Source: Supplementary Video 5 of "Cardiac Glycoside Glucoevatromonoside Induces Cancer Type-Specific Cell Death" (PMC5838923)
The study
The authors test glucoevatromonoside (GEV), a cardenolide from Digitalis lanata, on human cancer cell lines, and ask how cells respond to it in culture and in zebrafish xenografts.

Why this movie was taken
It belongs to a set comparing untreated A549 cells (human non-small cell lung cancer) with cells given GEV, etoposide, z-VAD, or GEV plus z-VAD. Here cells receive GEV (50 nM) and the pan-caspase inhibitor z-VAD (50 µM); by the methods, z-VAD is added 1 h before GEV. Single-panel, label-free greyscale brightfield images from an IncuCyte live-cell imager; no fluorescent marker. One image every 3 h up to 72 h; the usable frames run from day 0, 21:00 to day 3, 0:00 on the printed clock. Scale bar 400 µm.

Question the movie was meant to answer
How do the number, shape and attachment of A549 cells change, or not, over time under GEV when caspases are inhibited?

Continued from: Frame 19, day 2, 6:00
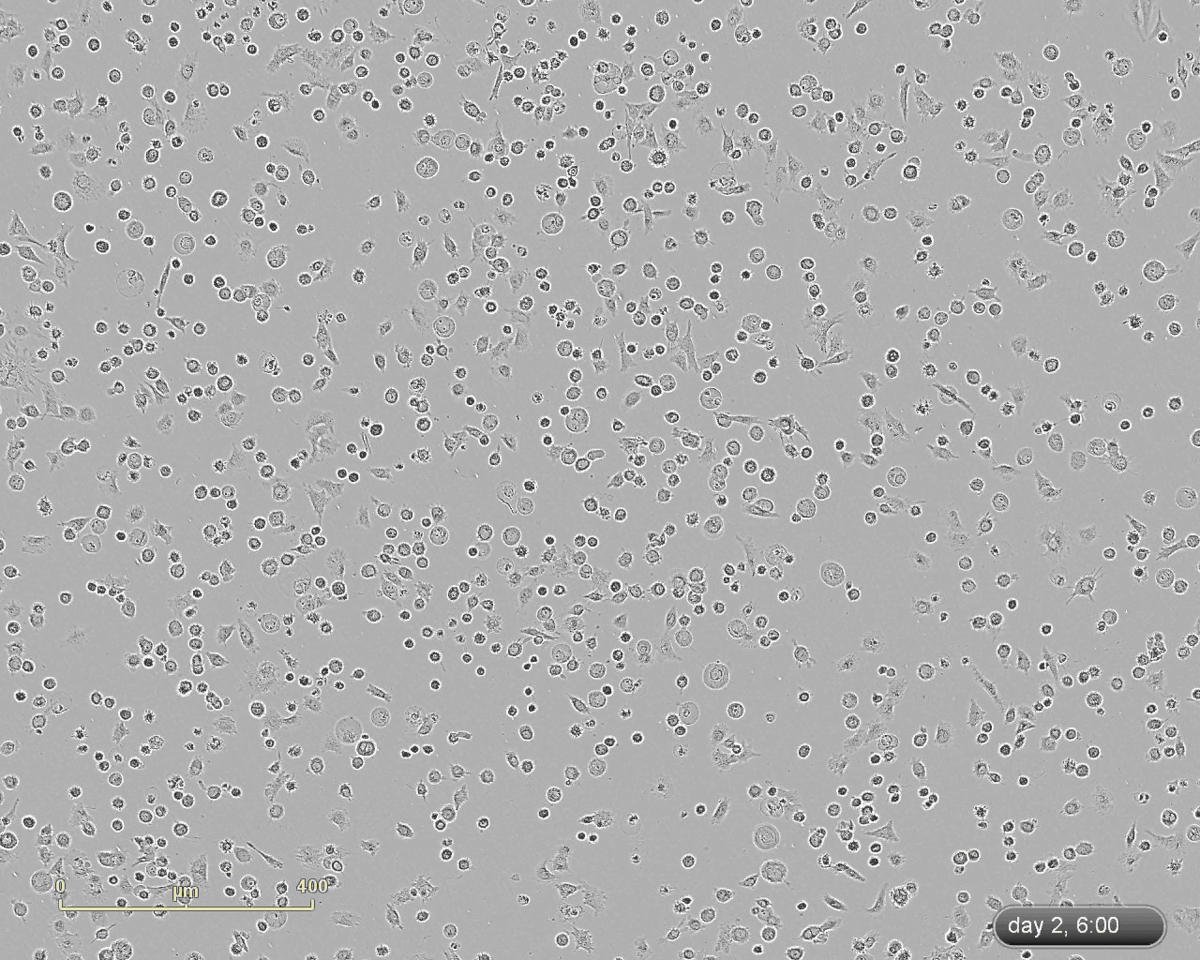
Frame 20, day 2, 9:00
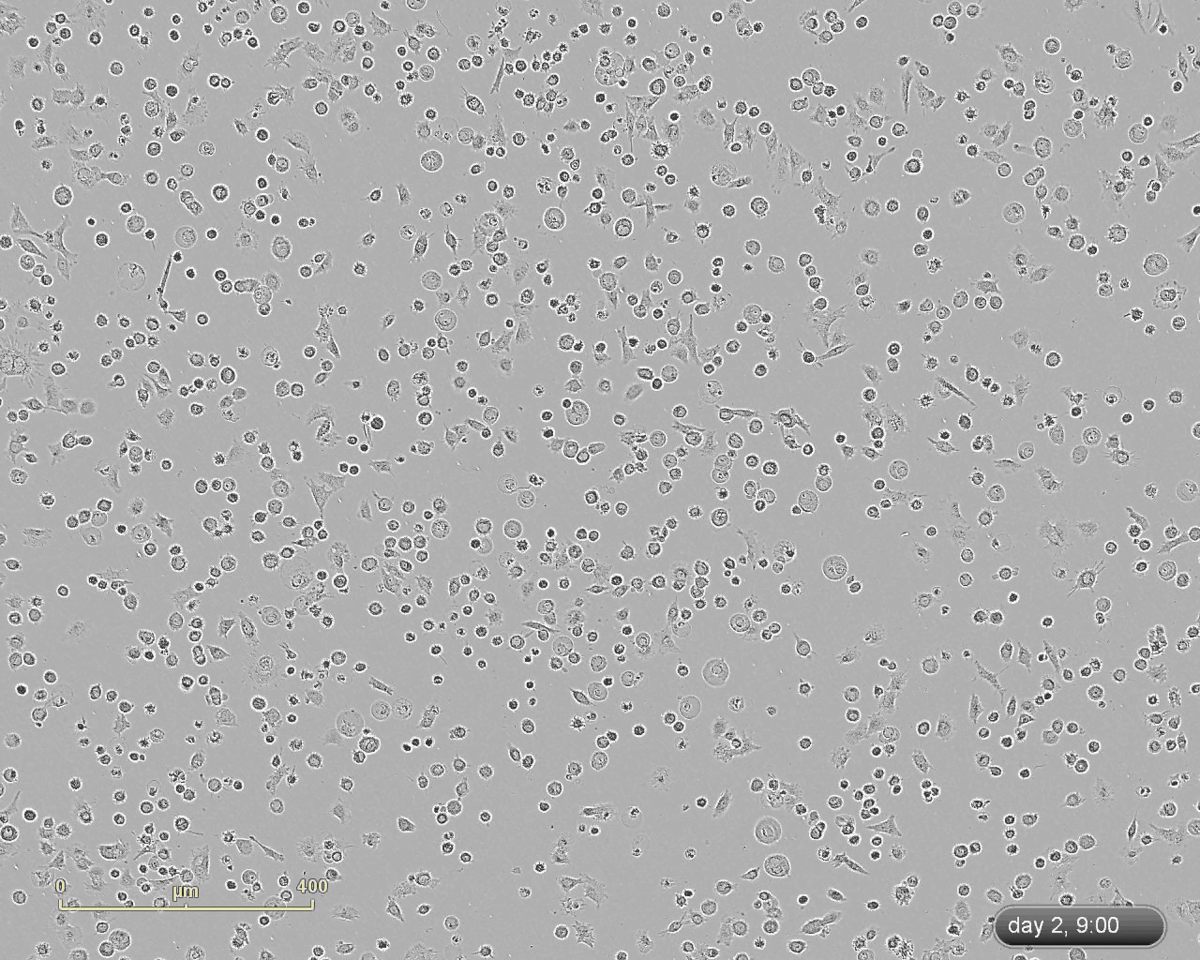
Swollen A549 cells continue to fail one at a time. Right of the centre, a large round cell with a crisp edge at 6:00 becomes a faint, granular ghost by 9:00, and pale swollen cells below the centre and toward the upper left empty in the same three hours. Adjacent cells stay sharp, so focus is an unlikely cause; they have probably lost soluble cytoplasm through a ruptured membrane. An osmotic route is plausible, but in ouabain-treated kidney cells the volume gain before detachment was judged too small to burst the membrane by itself (PMC7498651), so separate membrane or cortical damage may be needed. The teardrop-shaped cell also rounds and fades, leaving a thin strand near its still-outlined pale partner, while a dark cell beside them becomes a lumpy cluster, perhaps fragmenting.

Other cells are at earlier stages: above the centre, an irregular, bean-shaped cell rounds into a smooth sphere, and left of the centre a flat cell draws in towards a curved body. The domed cell persists as a pale, rounder outline. Many large spheres, small dark cells and spread cells barely change, showing that swelling does not lead promptly to leakage. Without a dye, death and its pathway remain unproven.

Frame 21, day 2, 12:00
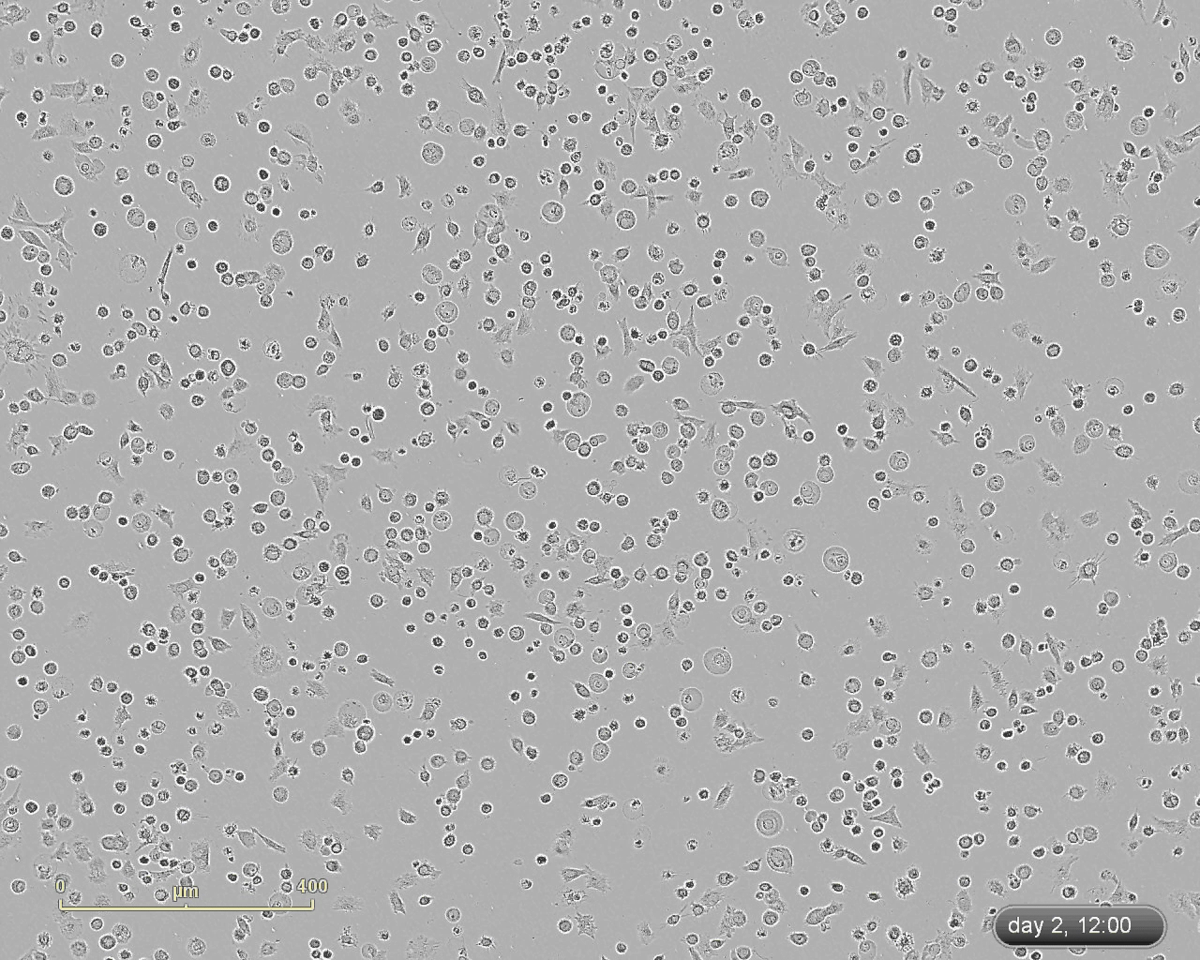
The A549 cells change less over these three hours, with little new rounding; the visible changes lie in the surfaces of swollen cells. Toward the lower right of the central region, a large round cell gains a pale crescent-shaped bubble along one edge, having carried such a bubble on day 1 and lost it by 9:00, and near the centre another gains a small one. Membrane is probably lifting off a weakened cortex, reversibly at first. Near the bottom of the field, a large sphere becomes lobed, consistent with a cortex that no longer holds an even shape, and two smooth cells there collapse into ragged, granular bodies, so failure slows but does not stop.

Earlier casualties change little: the ghost right of centre and the faded teardrop cell keep outlines and granules, so most leaked remains stay on the plastic instead of dispersing. The domed cell has shifted away from its spindle neighbour, suggesting a loose hold.

Right of centre, one pale round cell becomes almond-shaped around a central body. This could be partial re-spreading or collapse of a swollen cell. Star-shaped and flat cells persist, so the response remains uneven despite long exposure.

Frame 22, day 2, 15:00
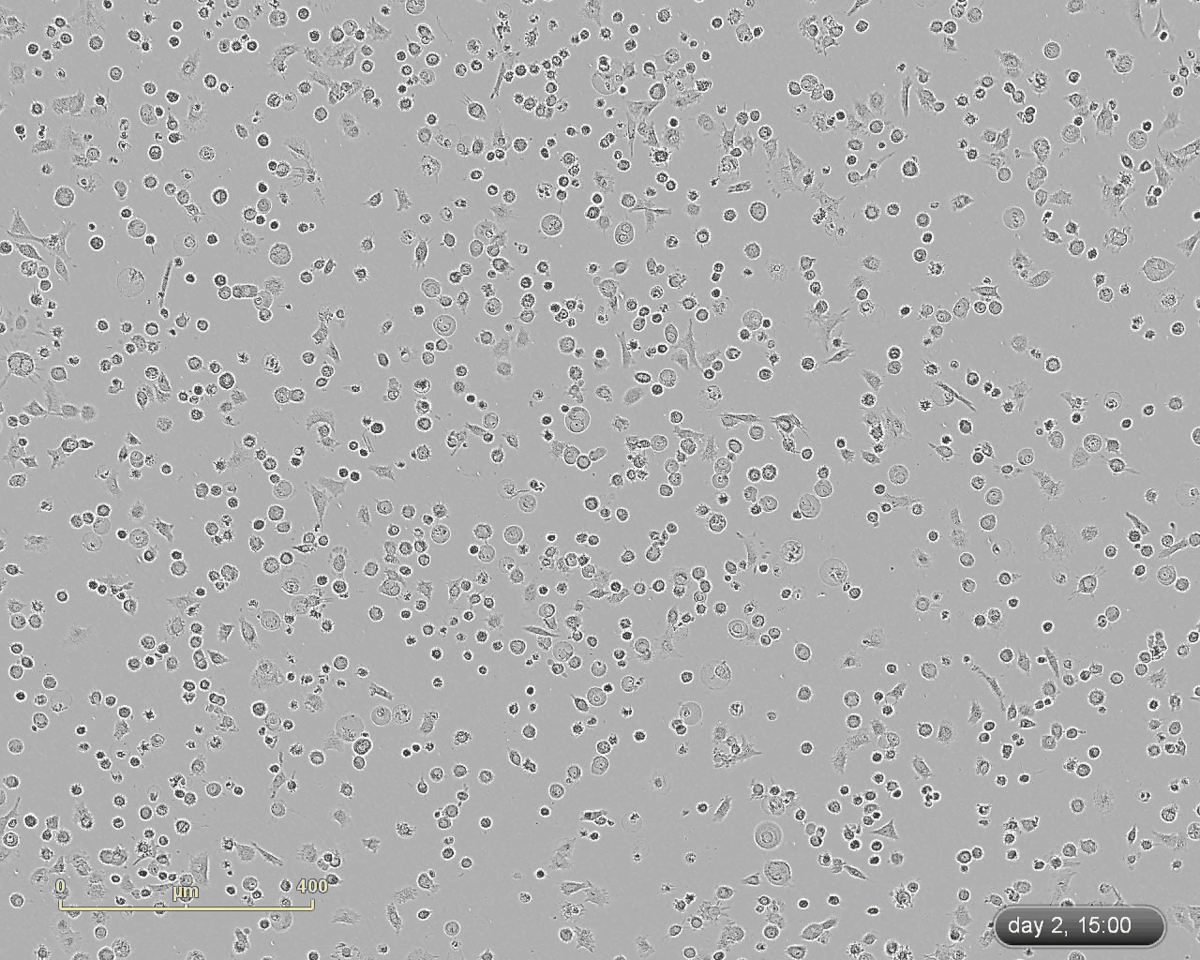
Membrane failure picks up among the swollen A549 cells. Right of and below the centre, three large, sharply outlined spheres fade into thin outlines with sparse granules within three hours, while close neighbours stay crisp, and smaller pale cells above and left of the centre do the same. They have probably leaked soluble cytoplasm through ruptured membranes, as in the earlier ghosts. This fits a necrosis-like end despite z-VAD, but cannot identify necroptosis.

Ghosting is not the only outcome. Above and left of the centre, a large smooth sphere collapses into a smaller, ragged, granular body with a short tail, perhaps by losing fluid around a still-contractile or stiffened cortex. Near the centre, another large cell stays intact with two rounded compartments, each with a dark spot. These are probably its two nuclei with nucleoli, because the flat cell it came from already had two, so some of the largest spheres come from binucleate cells.

Late retraction also continues: at the left edge, a broad star-shaped cell, also with two nuclei, gathers into a round body, leaving thin radiating fibres that probably mark its last adhesions. Most small, dark cells and some spread cells barely change.

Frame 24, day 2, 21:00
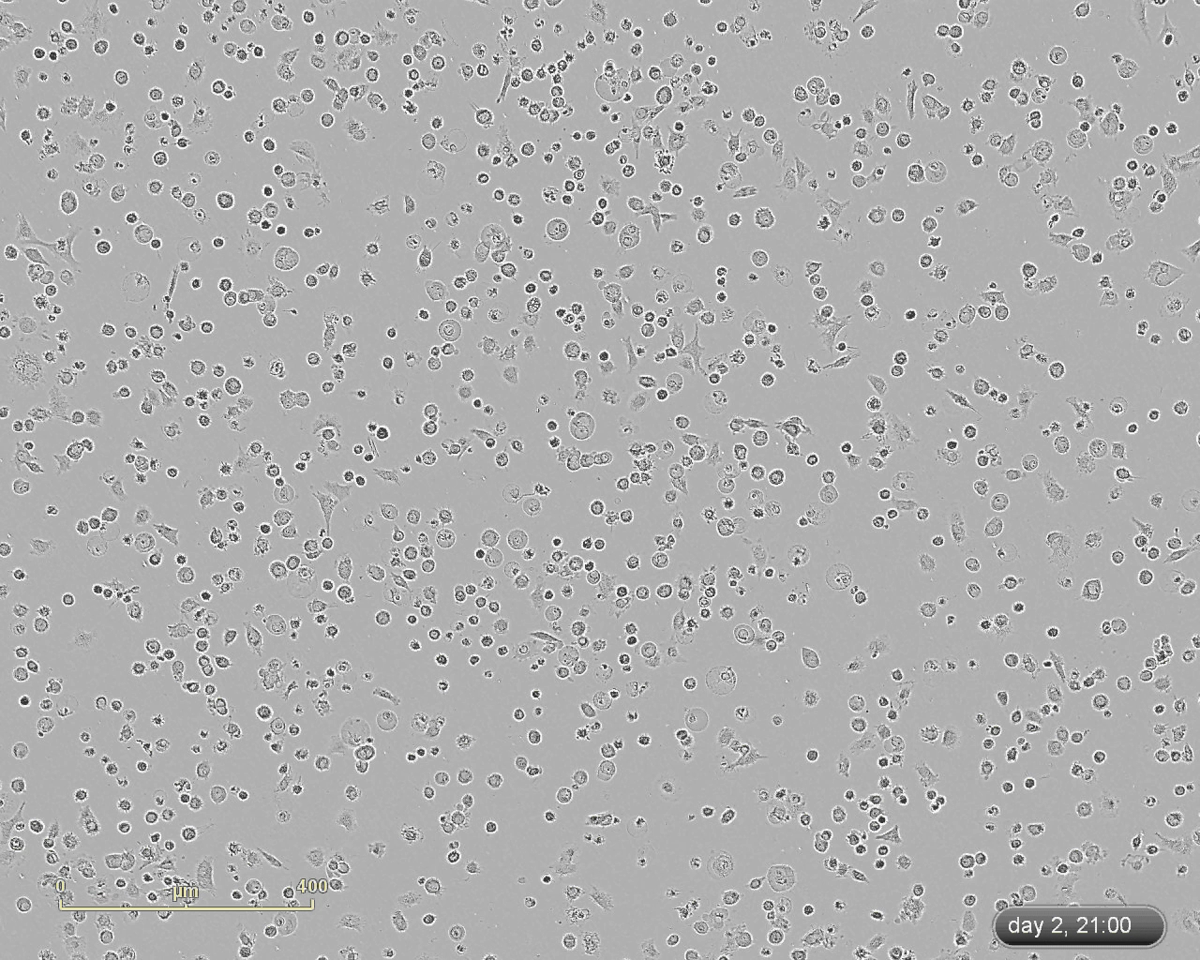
Surface failure among the swollen A549 cells now quickens: between 15:00 and 21:00 at least eight round cells, from the top to the bottom of the central region and to its right, fade into faint outlines with sparse granules. They have probably leaked, some after staying round and intact for more than a day. The left-edge cell that was star-shaped at 12:00 and round by 15:00 stays crisp at 18:00, then by 21:00 is a pale, ragged granular patch, so failure can also follow retraction quickly despite z-VAD.

Above and left of the centre, an irregular pale cell balloons over both intervals into a wide, thin-edged body around gathered granules, consistent with water entry after pump inhibition. The large binucleate cell near the centre becomes slightly oval but stays intact.

Right of the centre, a spindle shortens and thickens. Toward the upper right, a sphere that had sat alone since the first day disappears between 18:00 and 21:00, leaving bare plastic, so a single round cell can lose its last hold. Older ghosts, many small dark cells and several spread cells persist. The gaps stay open, and there is no mass detachment; the images cannot assign a death pathway.

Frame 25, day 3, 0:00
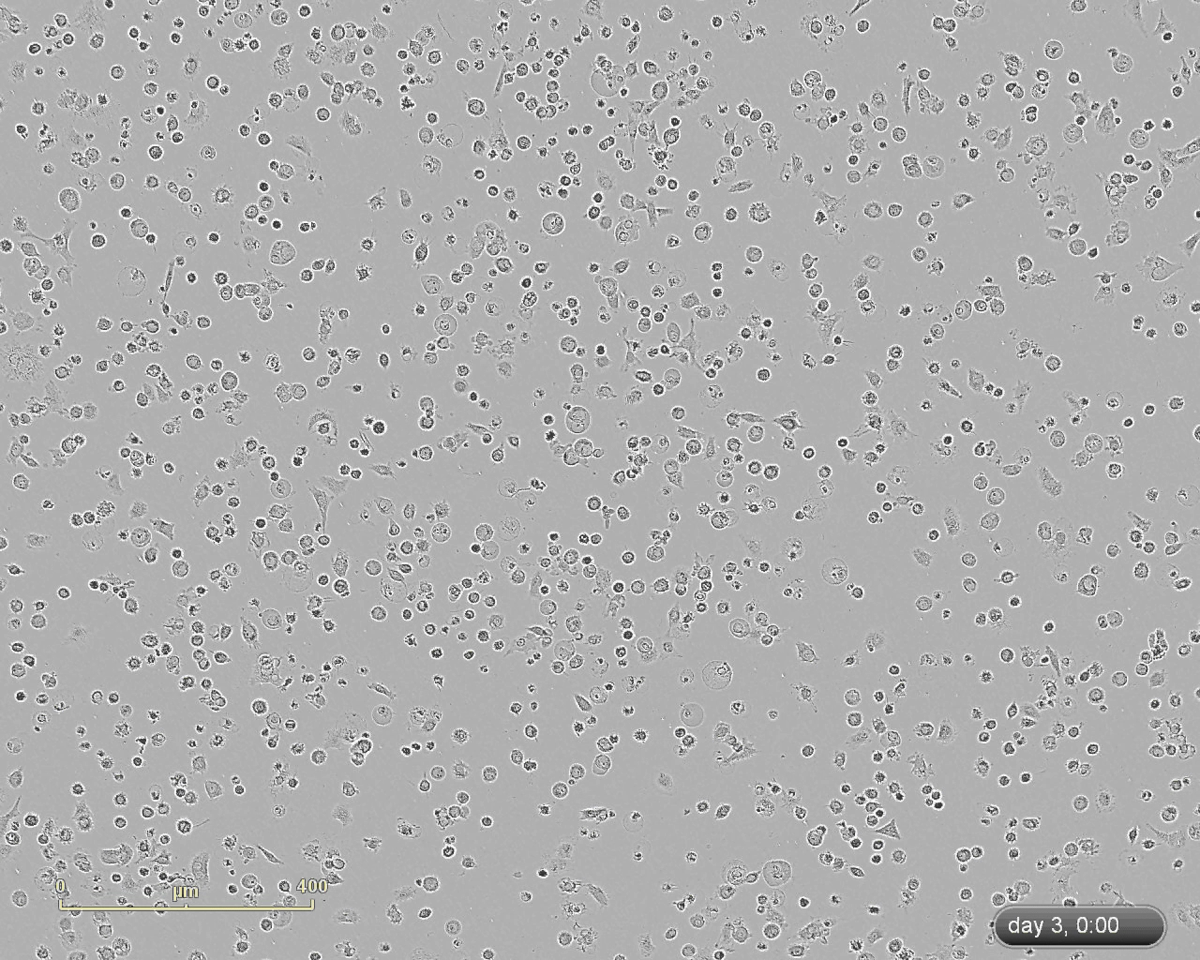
The A549 cells end the recording still changing individually: swelling and surface failure continue, with no visible recovery under z-VAD. Just below and left of centre, a large, crisp sphere fades to a faint outline within three hours, and so do the pale partner of the earlier teardrop cell close by and a round cell right of the centre, while other neighbours stay sharp. They have probably leaked their soluble contents like the earlier ghosts. Farther left and lower, a cell among spindles balloons into a wide, thin-edged body, consistent with water entry after pump inhibition.

Other cells take a different course. Toward the left edge, a compact round cell turns coarsely knobbly, and below and right of centre a smooth oval cell becomes ragged. These could be late blebbing or collapse around a damaged cortex; incomplete caspase inhibition remains possible.

The left-edge debris patch, most older ghosts and a few spread cells persist, without mass detachment or gap closure. Caspase inhibition, if effective, therefore did not preserve spreading, but the death pathway and z-VAD's contribution need controls and markers.

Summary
A549 cells stay spread through integrin adhesions, an intact actin cortex and ion gradients maintained by Na⁺/K⁺-ATPase. GEV, as a cardiac glycoside, is expected to inhibit that pump, while z-VAD should block caspase-driven apoptosis. At day 0, 21:00, many cells were still flat with visible nuclei, but many had already rounded. Rounding then spread cell by cell: round cells roughly doubled by day 2, with most of the rise over by day 1, 18:00. A few cells re-spread or withdrew bubbles before rounding for good. The rounded cells diverged: many stayed small, dark or knobbly, while others became large, smooth and pale, up to about 40 µm across. Swollen cells began to empty into domed ghosts by day 1, 3:00; more followed on each day, with at least eight between day 2, 15:00 and 21:00. By day 3, 0:00, ghosts, compact cells and a few spread cells coexisted. Pump inhibition, water entry and cortical weakening probably explain the swelling and rupture, but the movie measures none of them.

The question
The movie answers this largely when set beside its companions. Shape: flat and spindle cells largely gave way to round ones by day 1, 15:00, while swelling and ghosting ran from day 1 to the end without population recovery. Untreated and z-VAD-only cells stayed mostly spread and filled much of the field, so the rounding comes from GEV. GEV alone also gave round, swollen and domed cells, so z-VAD neither prevented these changes nor was needed for them. In ouabain-treated glioblastoma cells, z-VAD likewise rescued only part of the death (PMC4190379). Attachment: spreading was lost, yet most bodies stayed near their neighbours; a ghost on day 1 and a sphere on day 2 vanished, and no mass detachment appeared. Number: cells showed no obvious expansion, gap closure or wholesale loss, but remains count as objects. Whether z-VAD delayed or redirected death is still open, because the GEV-only field began sparser and no death marker was used.

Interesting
First, rounded cells took two lasting forms, compact or swollen. Several of the largest spheres came from visibly binucleate cells, so size or ploidy may matter; volume regulation or incomplete caspase block could too. The split is clear; its cause is a guess. DNA content, sodium and volume imaging, and a caspase sensor could test it.

Second, large spheres could stay crisp for hours, then become ghosts within one three-hour interval; two such spheres right of and below centre were sharp at day 2, 12:00 and faint by 15:00. I am fairly confident of membrane failure, but not of its pathway: in ouabain-treated kidney cells, swelling alone was judged too small to burst the membrane (PMC7498651). Minute-scale imaging with propidium iodide, osmotic protectants, and RIPK1 or MLKL inhibition would separate osmotic lysis from necroptosis.

Third, a few cells remained spread to the end, including a long spindle left of centre. They could be resistant, slow to respond, or already dead but still stuck down. I am sure of their persistence, not viability; viability dyes, ATPase α1 staining and drug washout could decide.

